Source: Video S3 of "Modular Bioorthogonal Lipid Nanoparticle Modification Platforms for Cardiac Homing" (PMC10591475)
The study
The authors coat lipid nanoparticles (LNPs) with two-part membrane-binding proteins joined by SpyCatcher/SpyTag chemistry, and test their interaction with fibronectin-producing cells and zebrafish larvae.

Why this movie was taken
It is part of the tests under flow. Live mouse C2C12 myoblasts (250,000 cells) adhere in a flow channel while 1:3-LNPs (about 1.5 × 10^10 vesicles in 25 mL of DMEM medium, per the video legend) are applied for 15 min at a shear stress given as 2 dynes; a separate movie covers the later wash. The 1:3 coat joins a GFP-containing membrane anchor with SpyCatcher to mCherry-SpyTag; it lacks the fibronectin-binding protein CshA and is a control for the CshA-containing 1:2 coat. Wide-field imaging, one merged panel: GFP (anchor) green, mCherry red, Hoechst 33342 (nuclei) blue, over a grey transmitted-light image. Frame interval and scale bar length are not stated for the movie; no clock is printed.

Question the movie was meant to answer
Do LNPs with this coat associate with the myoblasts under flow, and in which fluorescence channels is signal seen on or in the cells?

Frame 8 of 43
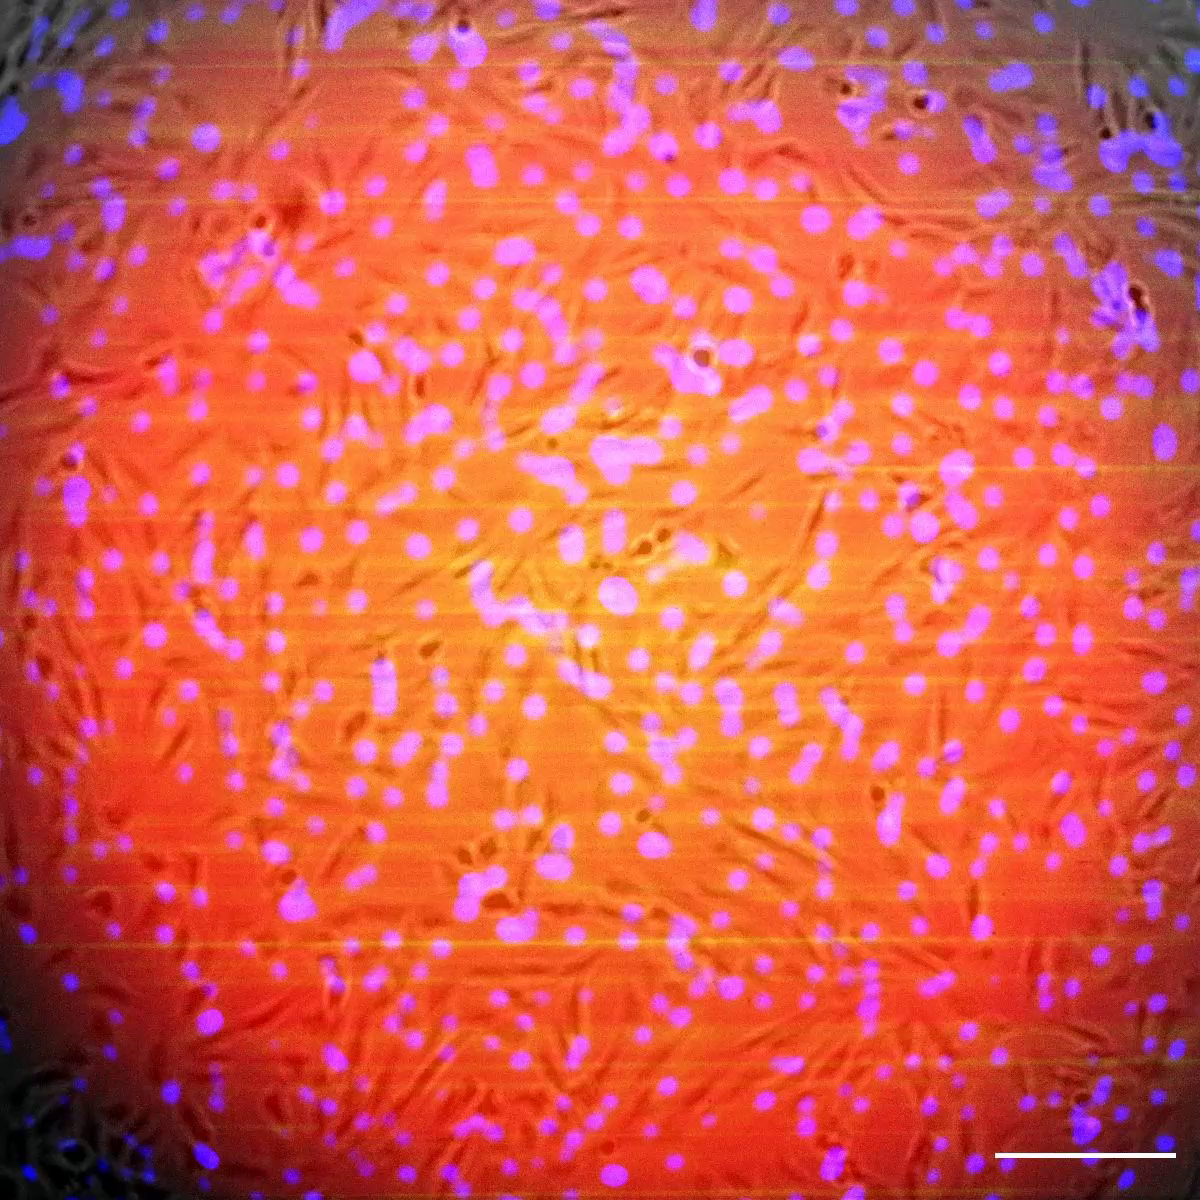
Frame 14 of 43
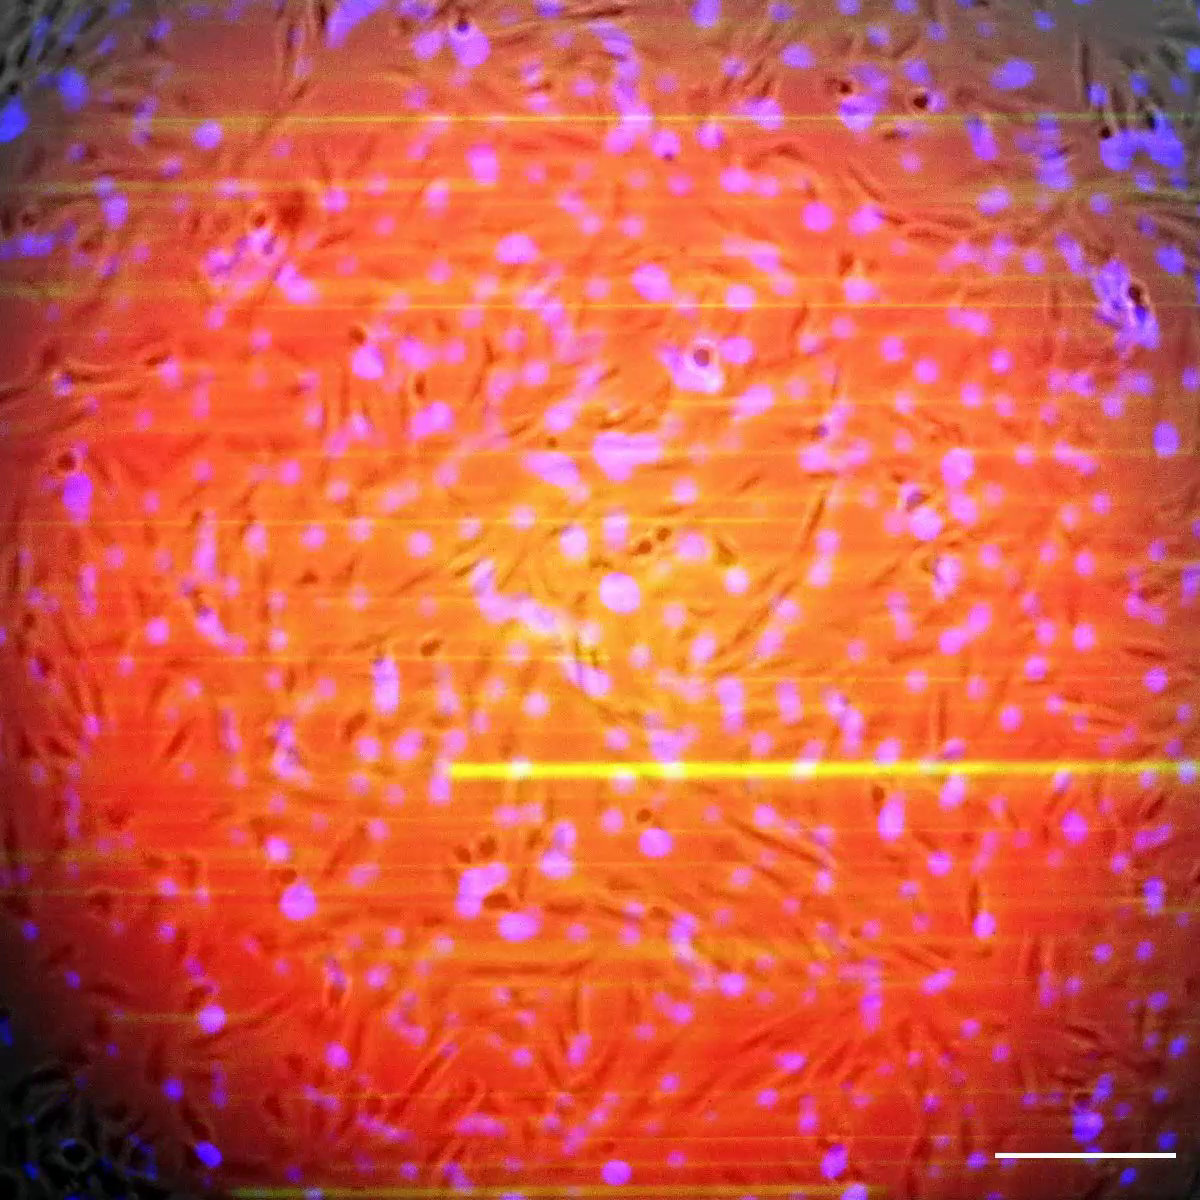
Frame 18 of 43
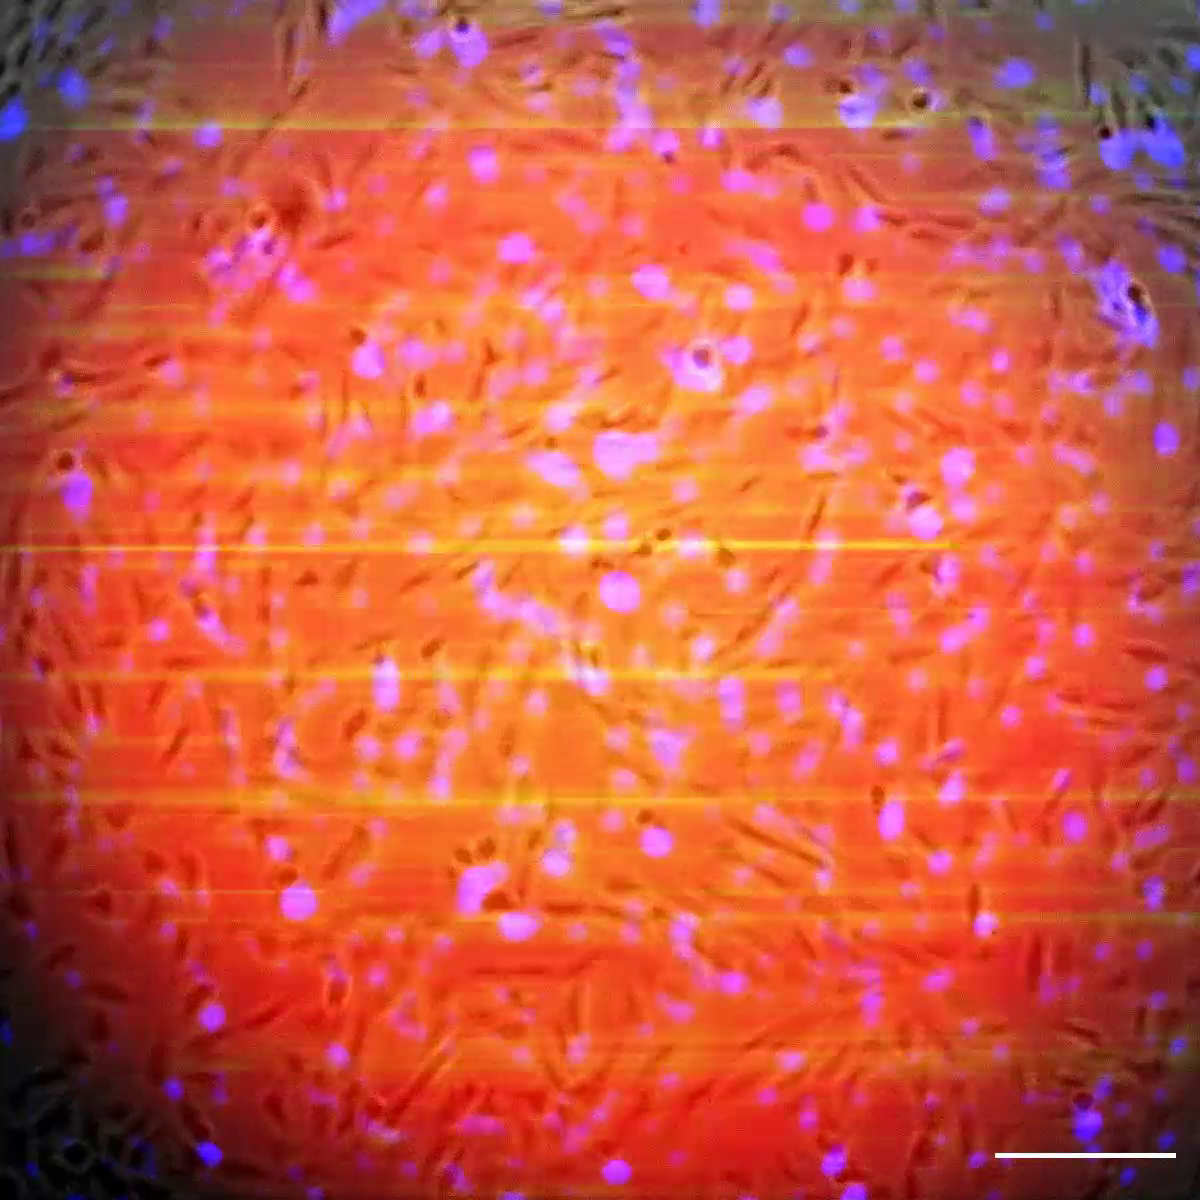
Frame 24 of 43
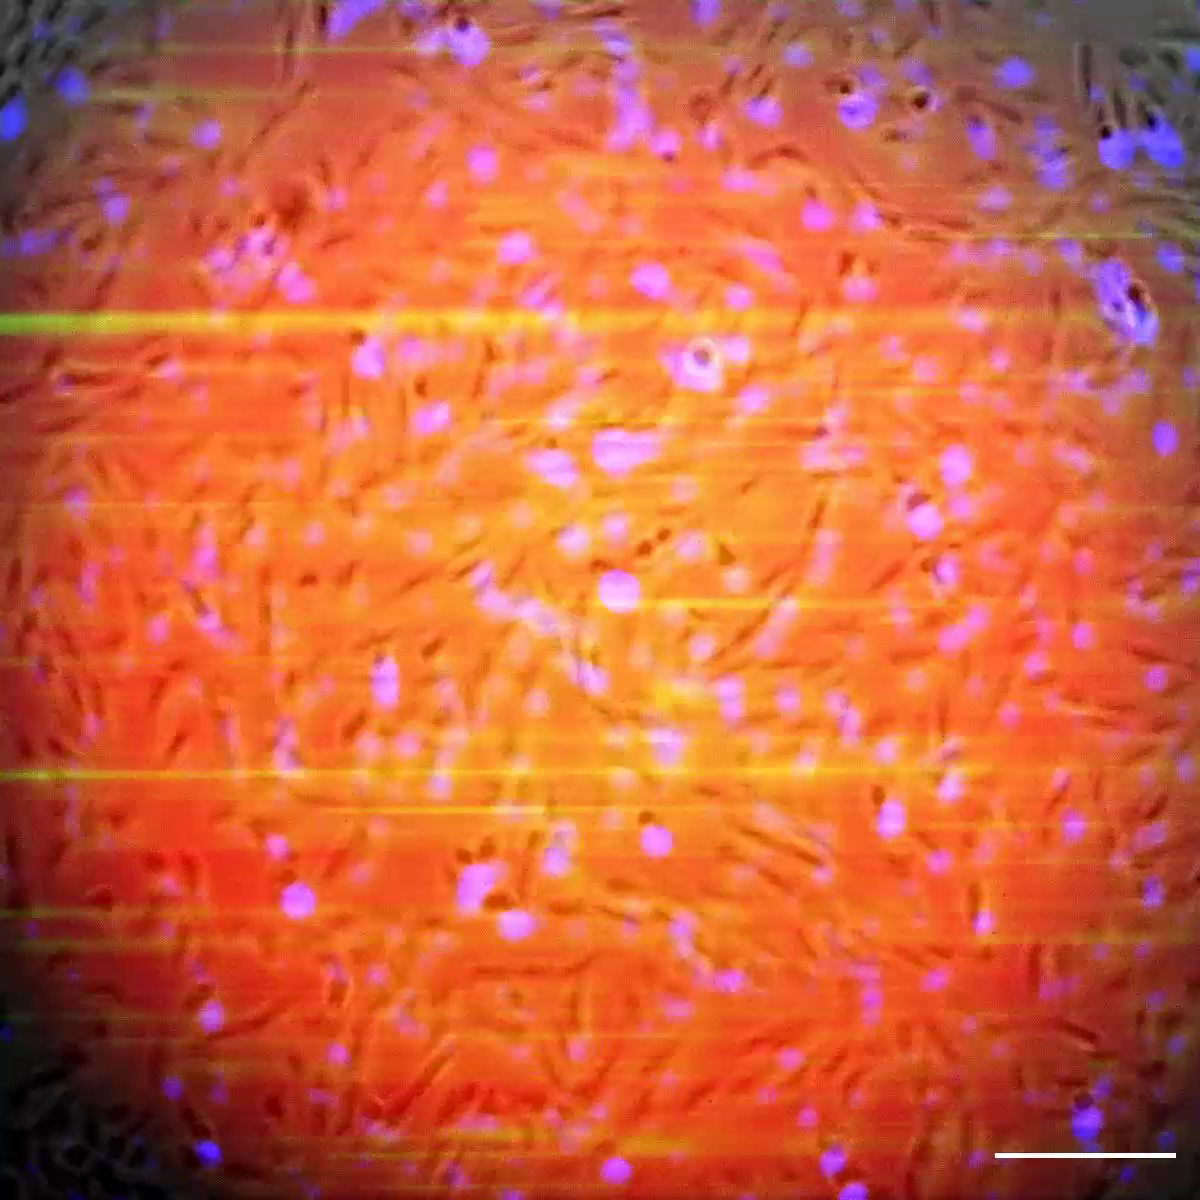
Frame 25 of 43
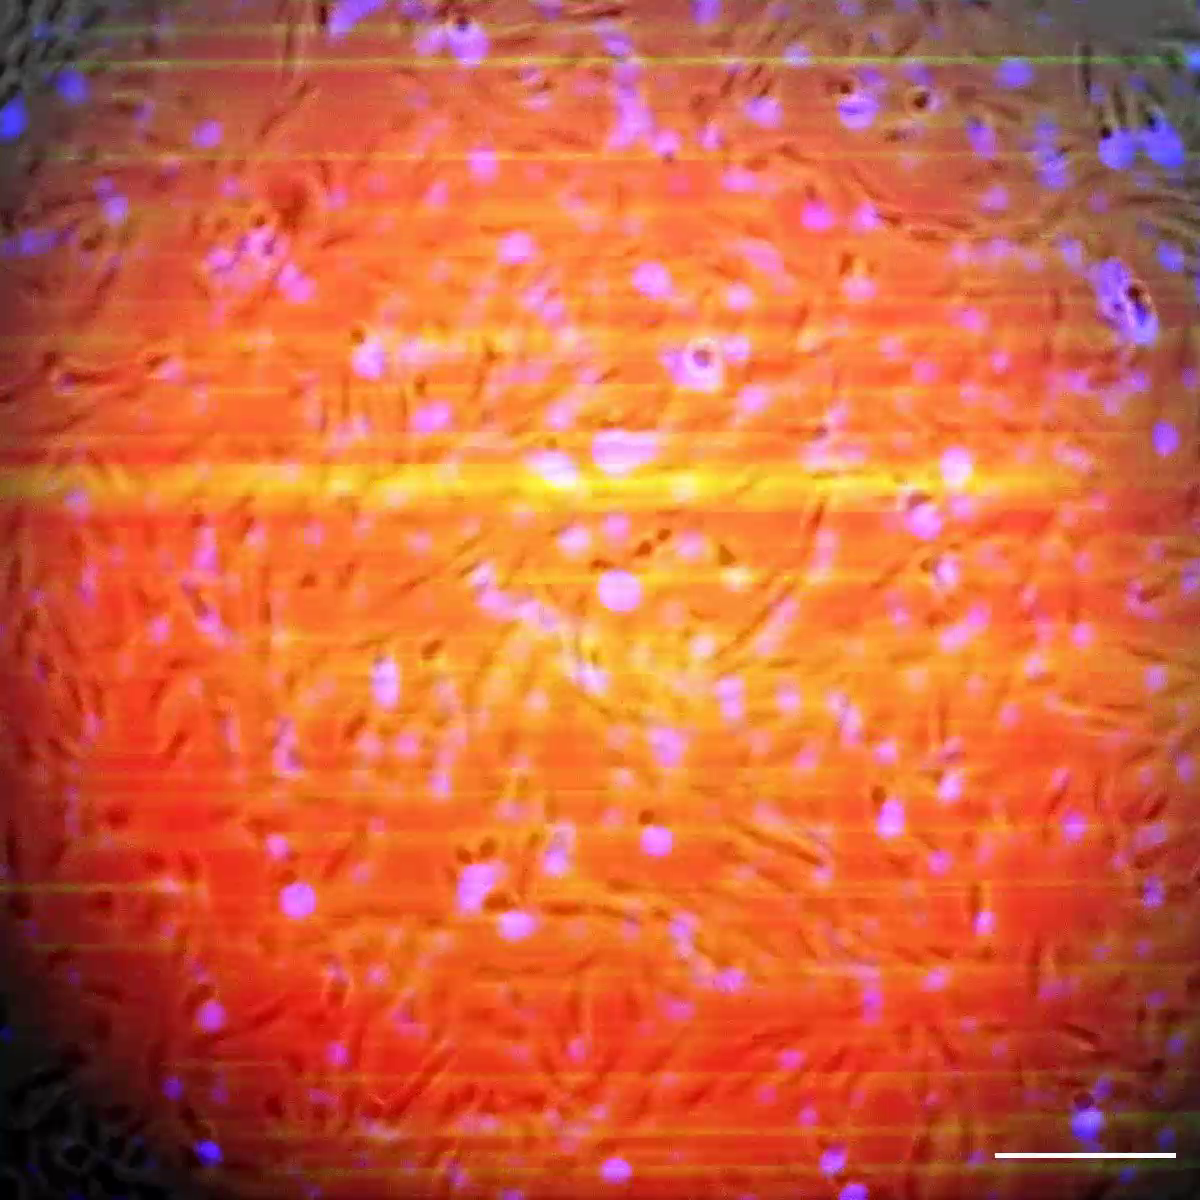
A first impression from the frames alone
Myoblasts slowly gain a cell-shaped GFP signal under shear although the coat lacks CshA. Frames: GFP becomes brighter over cells than over adjacent gaps. The gain is gradual and persists while the haze rises and falls (26-30). No conspicuous aggregate stays on the cells, so the material collecting is probably below the resolution of this imaging. Known: SpyCatcher was engineered from a domain of a fibronectin-binding adhesin, and the authors report that SpyCatcher-bearing coats bound C2C12 without flow. Inference: anchor-bearing particles or free anchor attach through SpyCatcher, the anchor or nonspecific contact. If so, this control has its own affinity and the baseline for judging CshA is not zero. Soft focus and refraction by the cells limit confidence.

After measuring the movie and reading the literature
Control particles slowly brighten muscle cells under flow
In one movie, while nanoparticles lacking the heart-homing protein flow past muscle precursor cells, a faint green cell-shaped glow builds up over about ten minutes; the source paper already reports green signal on these cells and credits the SpyCatcher part of the coat.

The movie shows myoblasts under flow with nanoparticles whose coat carries a GFP membrane anchor, SpyCatcher and mCherry, but not the fibronectin binder CshA. The first reader saw cells slowly turn greener than the gaps between them.

The cause cannot be tested from these videos: none has uncoated or SpyCatcher-free particles, a fibronectin block, or a wash of this field. The gain itself can be tested. In this one field, green near nuclei minus green in gaps rose from 2.2 to 13.5 grey levels, in 21 of 21 tiles, and by more than the grey reference in 19 of 21. Flipped masks gave 12 of 21 and 9 of 20, as expected by chance. Background haze matters because cells can bend its light, but contrast rose between frames 8 and 25 while haze was flat, and blurring early frames did not create it.

Several measurements limit this. Focus is lost badly. In the middle interval 5 of 21 tiles did not rise. After frame 25 haze also rises, contrast divided by haze stops climbing significantly, and frame 28 dips. The late gain and its size are therefore uncertain. Saturated red hides whether mCherry is on the cells.

Three of three companion movies have green cells. The CshA coat, already bright at its first frame, also gains during application in 21 of 26 tiles. In the control-coat wash, signal drops from 13.9 to 8.0 but remains; that is a different field.

The paper already reports this. It says only GFP was detected in cells treated with the control coat under flow, cites this movie, shows an in-focus end-point image, and concludes that SpyCatcher, derived from a fibronectin-binding adhesin, can bind the cells. It suggests unreacted anchor explains much of the signal. The message that the control baseline is not zero is the authors' own.

Mechanism remains inference. In static cytometry, particles with an anchor lacking SpyCatcher and CshA gave far less GFP, favouring SpyCatcher. Against a simple reading, a homologous adhesin carries its fibronectin-binding repeats separately from the domain type that became SpyCatcher, and the SpyCatcher-free protein still entered cells faintly.

The nearest other opened paper follows liposomes accumulating on collagen under shear, with a nearly non-binding control. What is left as new is a time trace from one defocusing merged video. The observation is real but ordinary. A useful test would be in-focus single-channel recordings of matched SpyCatcher-free and uncoated particles, washed in the same field.

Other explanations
(1) Defocus plus refraction of haze as the whole cause, about 10%: for, sharpness falls tenfold and contrast/haze is flat after frame 25; against, rise at flat haze, end-point figure, S4 signal after wash. It may inflate the late gain. (2) Hoechst leakage or autofluorescence, about 3%: nuclear blue fades as green rises. (3) Display or exposure change, about 2% as whole cause; it may contribute after frame 25. Molecular rivals, untested in flow: (4) charge or surfactant-anchor adhesion instead of SpyCatcher, about 30%; against, 5-LNPs bind little in static tests, though 5 was still faintly seen in cells by confocal. (5) Mostly unreacted 1-LNPs, the authors' own proposal; compatible with a SpyCatcher cause.

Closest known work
PMC10591475 (opened): same signal, same movie cited, same SpyCatcher explanation; what is left is only a time trace. PMC8618675 (opened): real-time liposome accumulation on collagen IV at 5-115 dyn/cm2; similar measurement, but matrix not cells, and its untargeted control bound negligibly. PMC5082641 (opened): SpyCatcher comes from a fibronectin-binding protein; in the homologous S. dysgalactiae protein the CnaB domain is listed separately from the fibronectin-binding repeats; no cell binding. PMC4741872 and PMC6177192 (not opened, search result only): targeted particles under flow.

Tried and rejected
A check gave no output (slow) and was replaced by a check. G minus B images were dominated by Hoechst. mCherry on cells could not be judged (saturation; 6 usable tiles). The first reader's statement that the gain persists regardless of haze in frames 26-30 is only partly right: frame 28 drops. Treating S4 as a wash of the same field was rejected.

